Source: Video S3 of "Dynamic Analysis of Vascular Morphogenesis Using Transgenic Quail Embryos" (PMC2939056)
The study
The authors made transgenic quail, Tg(tie1:H2B-eYFP), whose endothelial cells carry a fluorescent nuclear label, and filmed whole embryos in culture to follow these cells during early blood vessel formation.

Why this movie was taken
It shows nuclei and endothelial surfaces together in a living, otherwise unperturbed embryo. Green is H2B-eYFP in endothelial nuclei; it binds DNA, so brightness also follows DNA content. Red is QH1 antibody tagged with a far-red dye (Alexa 647), marking quail endothelial cell membranes. It is one merged wide-field epifluorescence view from the ventral side, tiled from adjacent fields. The companion Video S2 caption, which appears to describe the same recording, gives QH1 injection at stage 7-8, a 10x objective, and a frame about every 13 min for 8.5 h until 15 somites (stage 11). The printed clock runs from 0.00 to 8.28 h over 37 frames. The scale bar length and the embryo's orientation are not stated for this movie.

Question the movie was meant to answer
How do the position, arrangement, shape and division of labelled endothelial cells change, if at all, over these hours?

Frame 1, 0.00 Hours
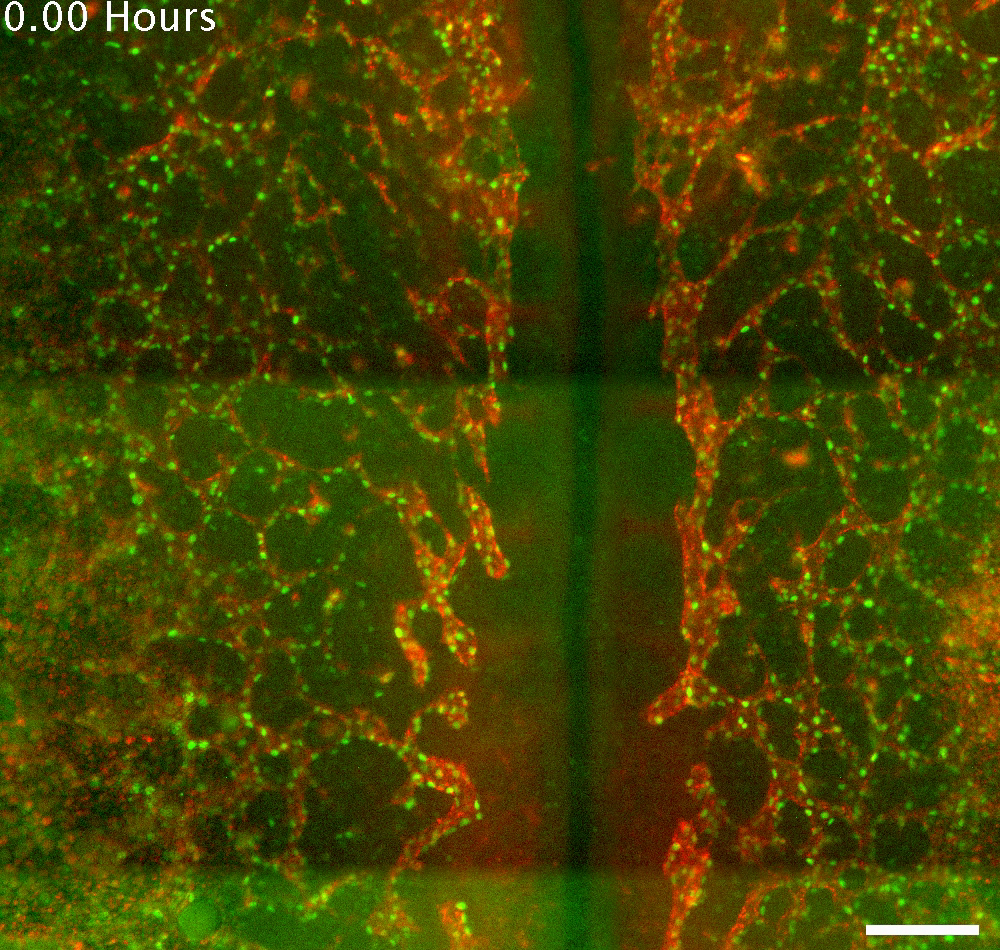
The embryo is building its first vessels by vasculogenesis: mesoderm-derived angioblasts assemble in place into cords and a polygonal network, which later hollow out, fuse and remodel into arteries and veins. In amniotes generally, VEGF promotes this assembly, while BMP antagonists from the notochord help keep the midline free of vessels. Here H2B-eYFP marks each Tie1-expressing endothelial nucleus and QH1 outlines the cell surfaces, so the recording can separate cell migration, shape change, division and bulk tissue movement as contributors to vessel formation.

At the start, the endothelial cells already form two populations. Flanking the unlabelled axial strip, where the neural tube and notochord should lie, densely nucleated, QH1-rich cords run lengthwise; these are most likely the dorsal aortae in formation. They are unfinished: one cord is largely continuous over much of its length, while its partner breaks into blunt, separate segments, and both have gaps toward the same end. That end is probably caudal, since vessels usually mature from head to tail. Farther laterally, chains of nuclei joined by thin QH1-positive processes enclose avascular islands, the typical primary plexus. Some branches already link plexus to cord. Whether any cord has a lumen or carries flow cannot be told from this wide-field view.

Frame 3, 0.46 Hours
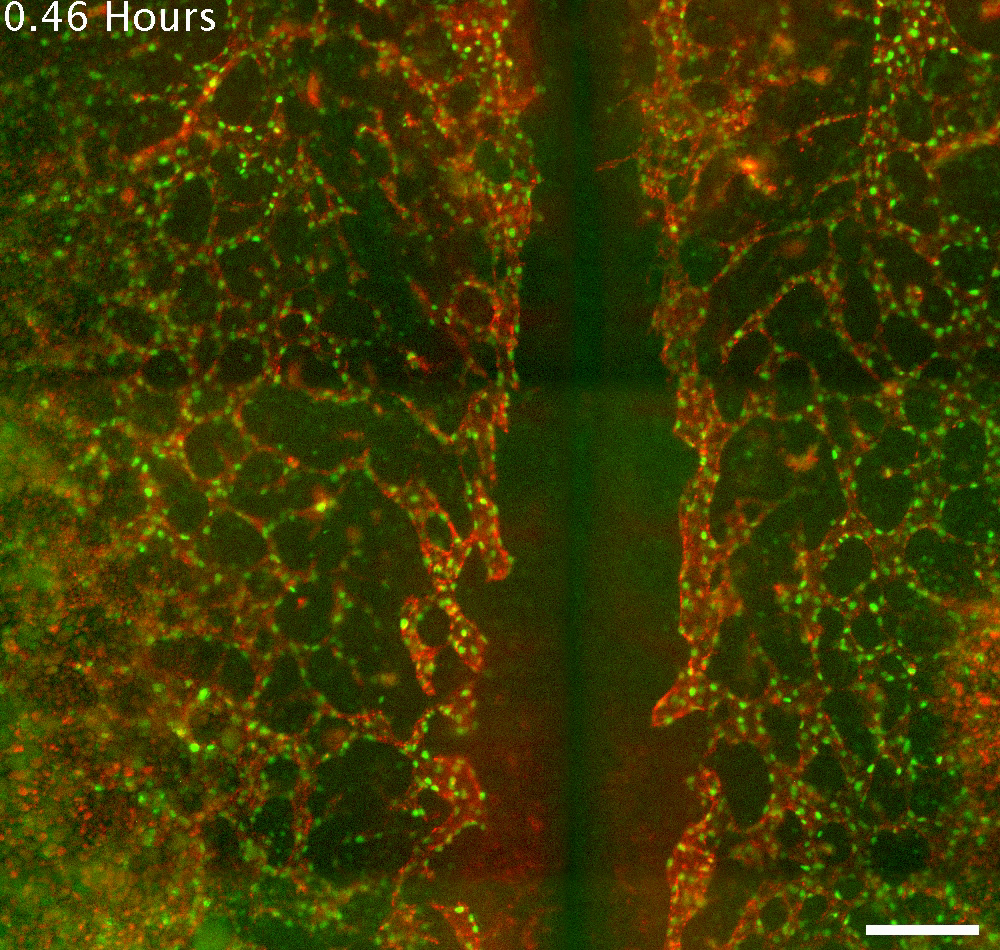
The endothelial cells are joining separate cord segments into longer, more continuous aortic primordia, so vessel assembly advances within half an hour. In the more fragmented cord, the thin tail of the upper segment meets the blunt segment just beyond it, making a nearly unbroken strand. The opposite cord's two pieces at the presumed caudal end also look better connected. The next gap in the fragmented cord narrows but stays open, and the large gap in its partner persists.

Cells at the segment ends probably reach out, adhere and draw neighbours in, likely through junctional cadherins, which are not labelled here. Growth by division seems an unlikely main cause over so short a time. Near the presumed cranial end, the fragmented cord shifts toward the midline while its partner hardly moves, so the gap between them narrows by about a tenth. The plexus beside the fragmented cord shifts with it, which suggests carriage by moving tissue rather than independent migration.

Laterally, most polygons keep their neighbours. More of the plexus is distinct on one flank, but changing focus could explain this, so it is not evidence of new cells.

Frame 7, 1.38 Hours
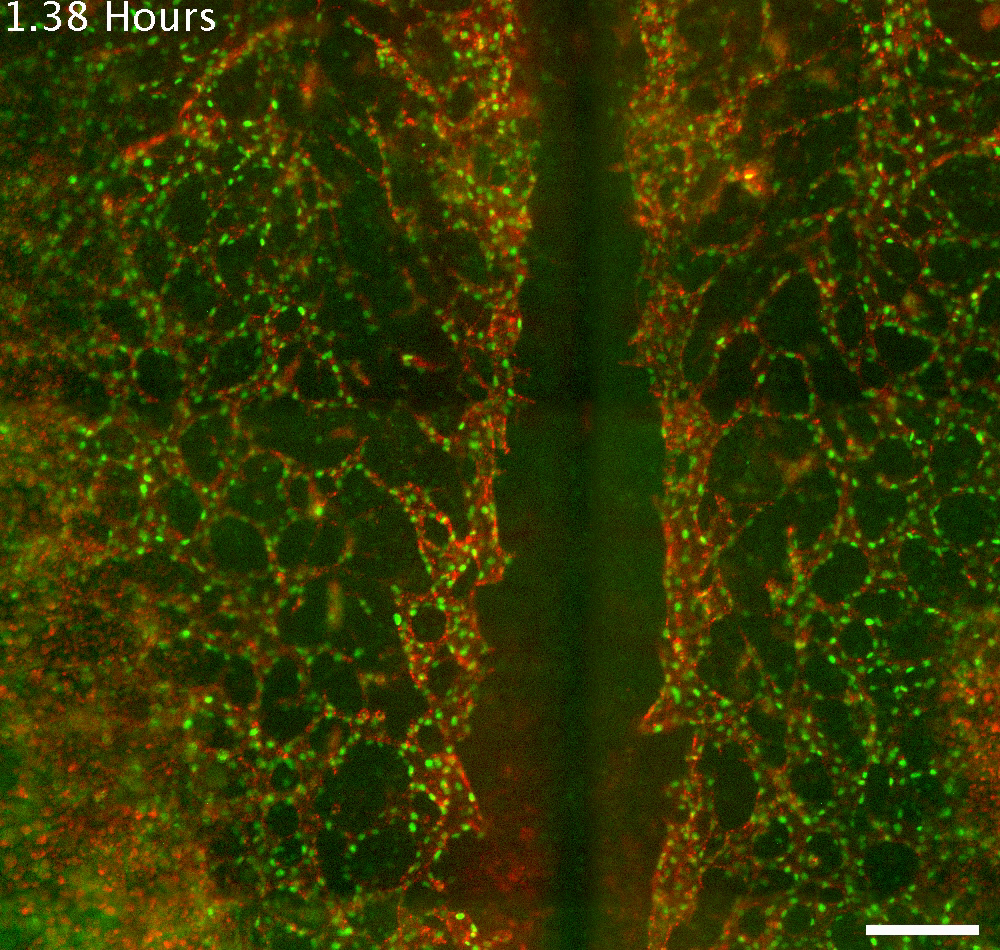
The endothelial cells now close the large gap in the more continuous aortic cord, and they do so mainly by recruiting a plexus branch. Cells from the cord's base and the neighbouring plexus arch over an avascular island. A thin, nucleated strand then runs from this arch along the island's medial edge and meets the segment beyond by about 0.9 h, so the island becomes bounded on that side by the cord. The cord's original blunt tip does not make the bridge; it stays as a side spur that thins to a point. In the partner cord, the next gap also fills with nucleated cells.

Short QH1-positive spikes now point from the cords toward the midline, but the cord body does not cross it. They are probably exploratory protrusions limited by midline inhibitors. The bridged cord moves medially, somewhat more than the plexus beside it, while its partner hardly moves. The midline gap therefore narrows by about a tenth to a sixth along the trunk; tissue carriage explains part of this, and cord widening or migration could supply the rest. Rearrangement probably dominates the bridging, since no dividing nucleus can be picked out in the bridge.

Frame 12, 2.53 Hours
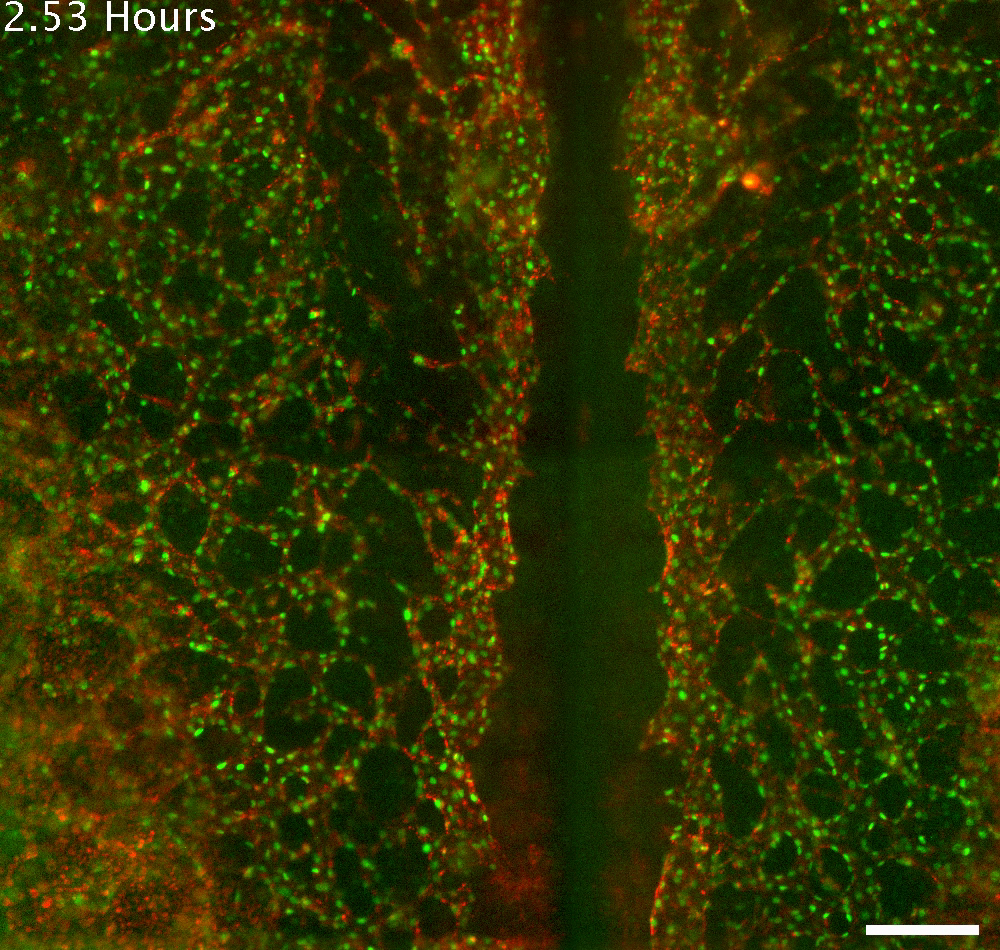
The endothelial cells have moved from joining the aortic cords to consolidating them. Around the closed gap, the thin bridge has become a broader, multinucleate strand; the pointed spur beside it persists, shorter and blunter at the end. The partner cord's medial spur is absorbed into a smoother margin. Cells probably pack along the cord under cell-cell adhesion and tension, as neighbours join the bridge.

The plexus changes less: most lateral islands keep their neighbours, although a small island within the fragmented cord contracts slightly, suggesting that its surrounding strands are gathering into the cord. The midline stays free of cords but keeps narrowing, by about 7% caudally and up to a fifth cranially. It does so gradually rather than in one jump, so this is a real approach of the medial edges, by widening, migration or both.

QH1 looks more punctate along the cords, possibly from antibody internalization or focus. In the plexus, a few nuclei brighten and condense into a short bar and are followed one frame later by smaller nuclei set to either side (near 1.84-2.30 h), so some endothelial cells are probably dividing while the network is remodelled.

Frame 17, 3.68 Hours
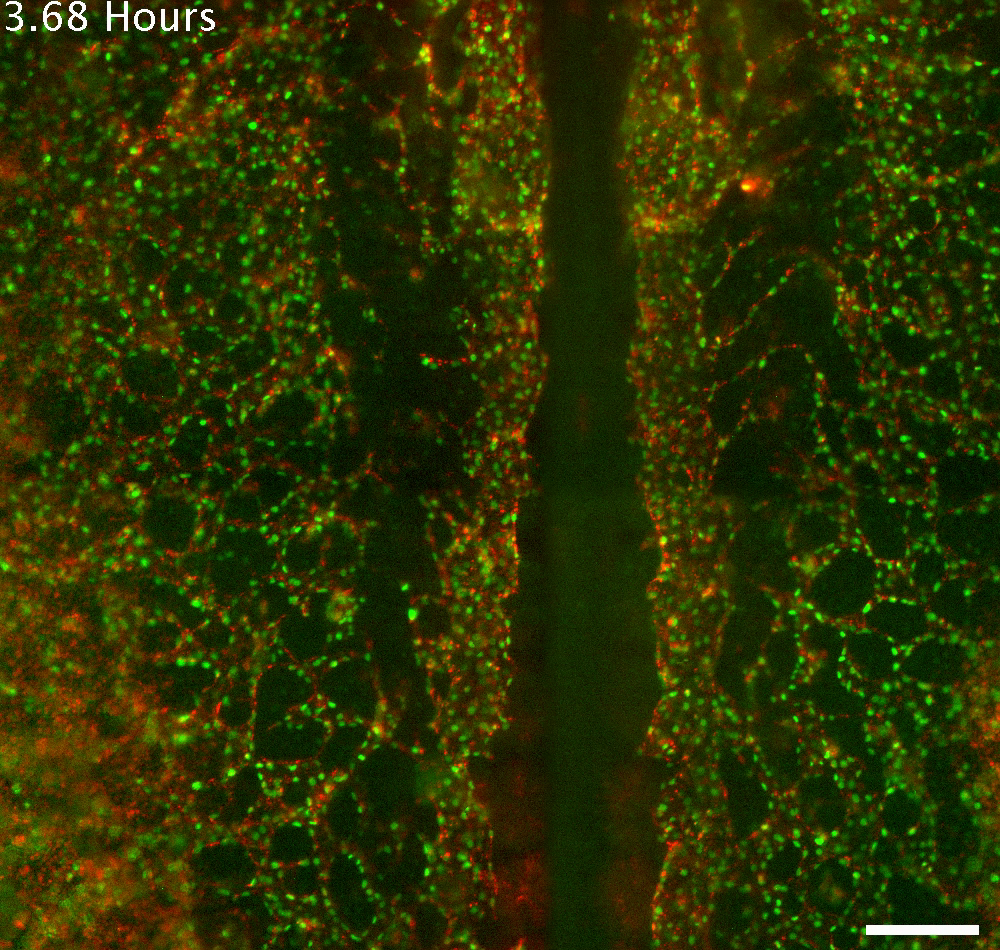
The endothelial cells are turning the joined cords into broad, nearly continuous aortic primordia while setting them apart from the plexus. Most small islands inside the formerly fragmented cord fill in or shrink, and nuclei spread more evenly across it, so the cells have probably packed together as its strands fused. The medial edges keep converging on the still-clear midline, now mainly in the middle and caudal trunk, where the gap narrows by about a tenth. Transverse QH1-rich bands also appear at matching levels on the two cords, the most cranial being strongest, an early sign of segmental patterning.

Beside the formerly fragmented cord, a branch linking it to the plexus fades and the sparse strip widens as the nearby plexus shifts laterally. Cells may have detached or been pulled apart, though lost focus could hide a link. On the opposite side, slender nucleated chains still bridge to the plexus.

The plexus also remodels: a nucleated strand enters a large island from its medial wall and partly subdivides it, a sprouting-like protrusion. Division adds cells: single nuclei condense into a bright bar and split into two daughters within one frame interval (near 2.53, 3.22 and 3.45 h).

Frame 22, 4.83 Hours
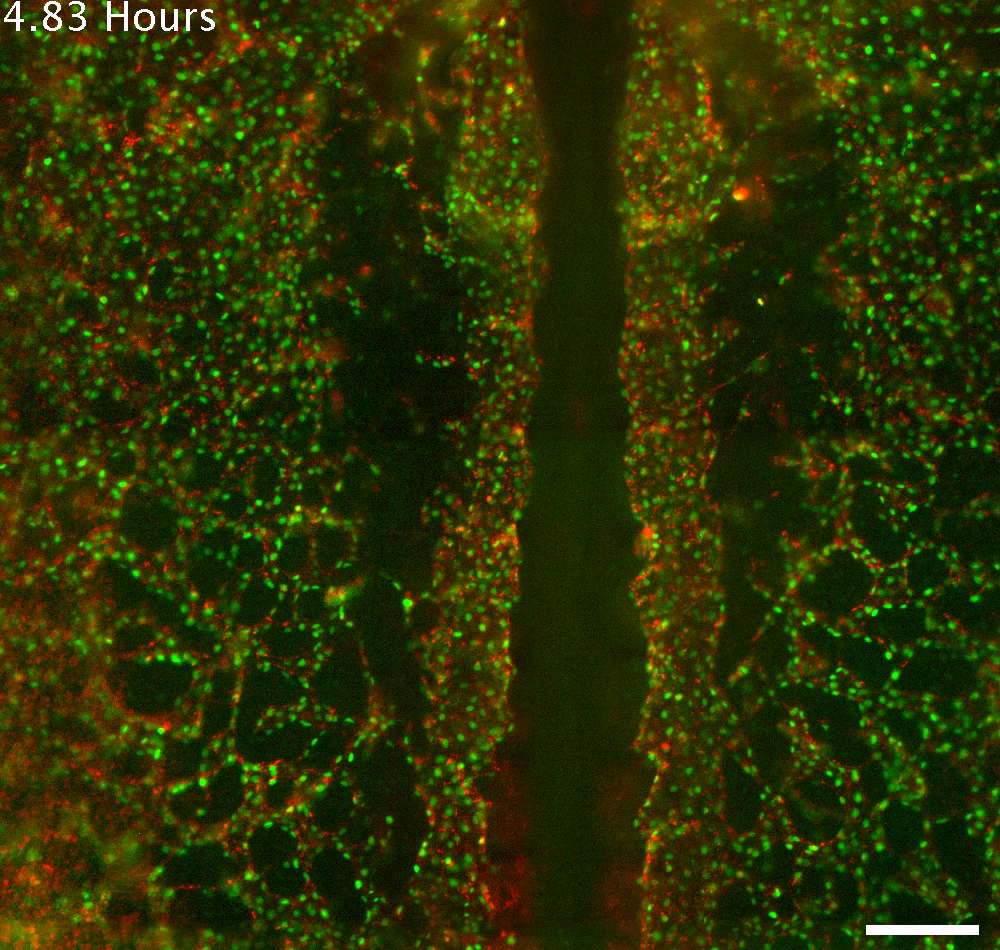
The endothelial cells keep the aortic cords as broad, continuous bands while further reducing their connections to the plexus. On the more continuous cord's side, the slender nucleated chains that arched across to the plexus progressively break up, leaving isolated nuclei and thin QH1-positive threads; nuclei in the cranial part of this strip fall by nearly half. Cells could withdraw, move into a neighbouring vessel or be stretched apart, although links leaving the focal plane could look the same. Toward the caudal end, this cord's lateral edge is also cleaner.

The opposite plexus moves laterally with most polygons intact, which favours carriage with the tissue over independent migration of each cell. The strand inside its large island stays and thickens to roughly two rows of nuclei, but still shows no clear junction with the far wall. An island farther out opens wider; strand rearrangement may contribute, but haze clearing there probably exaggerates it.

The midline gap hardly changes cranially but narrows by more than a tenth through the middle and caudal trunk, so convergence now lags toward the tail. Division is visible: a bright nucleus beside the formerly fragmented cord splits into two that move apart (4.14-4.37 h), and another splits in the plexus.

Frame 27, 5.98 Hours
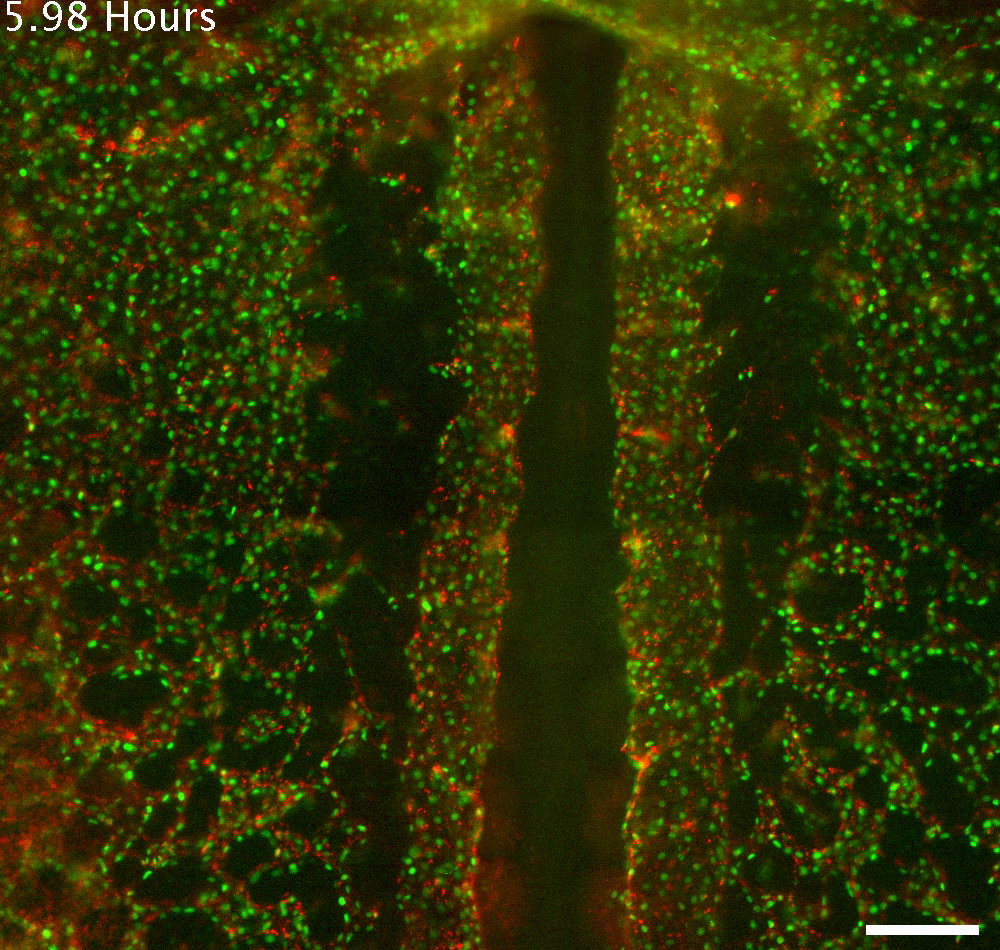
The endothelial cells are widening the aortic cords while the head fold remodels around them. An arched, endothelium-bearing rim now advances over the cranial end, most likely the anterior intestinal portal, which moves caudally to form the foregut in chick [PMC5007377]; this strengthens the orientation guess. Both cords broaden over much of their length and the midline strip narrows modestly. Spreading, lumen expansion or added cells could all contribute.

In the sparse strip beside the more continuous cord, isolated endothelial cells travel medially, and some reach the aortic margin. One condenses and divides near 5.0 h and its leading daughter then joins that margin; a second divides near 5.9 h. The strip therefore empties partly because its cells migrate into the aorta, while dividing.

QH1-rich transverse streaks become clearer, evenly spaced and largely paired across the two cords. Caudally, diffuse QH1 haze outlines similar-sized paired blocks, probably somites, and on one side a streak lies beside the cleft between two. The streaks probably mark intersomitic levels, where intersegmental vessels arise in other embryos.

The plexus beside the formerly fragmented cord moves farther laterally and its strands thicken; the invading strand rounds into a compact cluster. On the opposite side, a caudal branch still joins cord to plexus.

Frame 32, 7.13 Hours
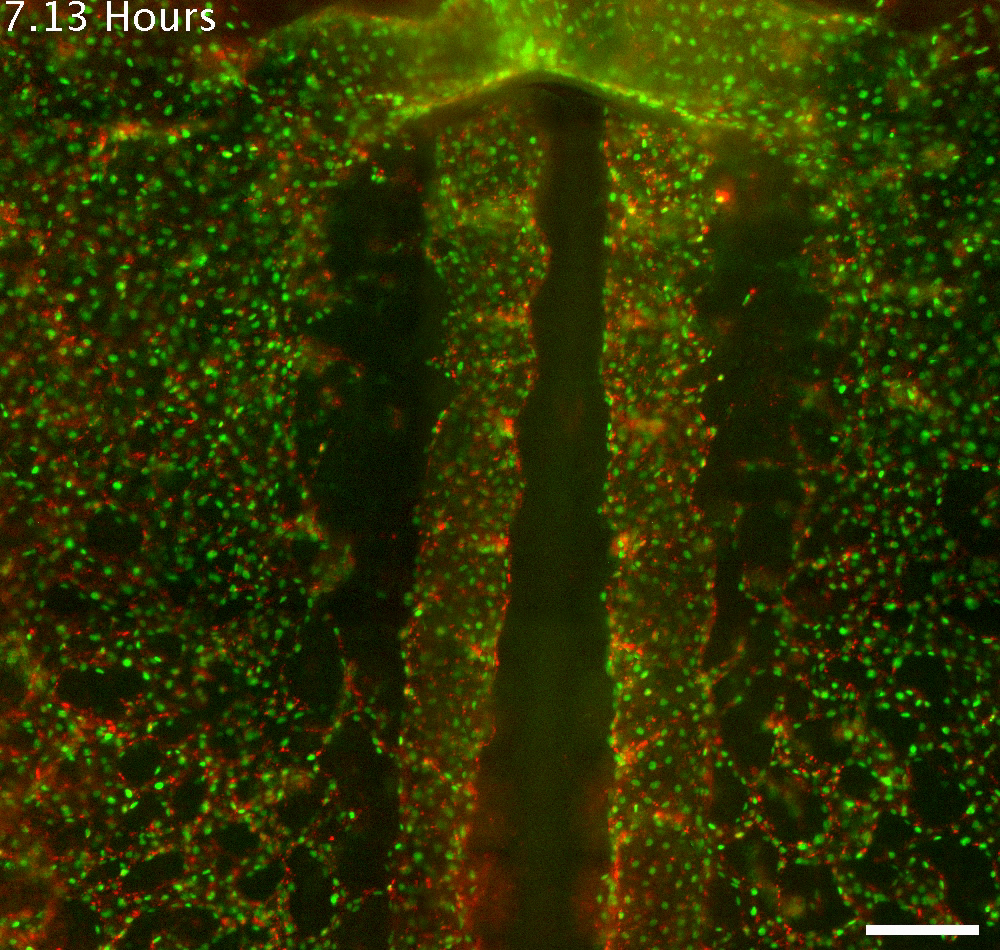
The foregut rim continues steadily caudally, carrying a broad sheet of endothelial nuclei that probably includes endocardial or vitelline vein precursors. A bright QH1 spot beside the aorta barely shifts along the axis, so the rim is folding ventrally over the aortae, hiding their cranial ends rather than shortening them.

The endothelial cells also make the plexus more sheet-like. Beside the formerly fragmented cord, the compact cluster loosens and joins neighbouring strands, and its island largely fills. On the opposite side, a ring-shaped island also loses its outline. Vessel widening and strand fusion probably contribute, though softer focus exaggerates the filling. Larger islands and the nucleated arc bounding the plexus medially persist.

The midline gap narrows by up to a third near the rim but only about 5% caudally, where much of the edge movement is a shared sideways shift. Medial spikes on the more continuous cord flatten. Most of the remaining isolated cells in the cranial strip beside this cord reach its margin, extending their recruitment into the aorta, while a caudal branch still links it toward the plexus. No division is clear in this interval, among denser and softer nuclei.

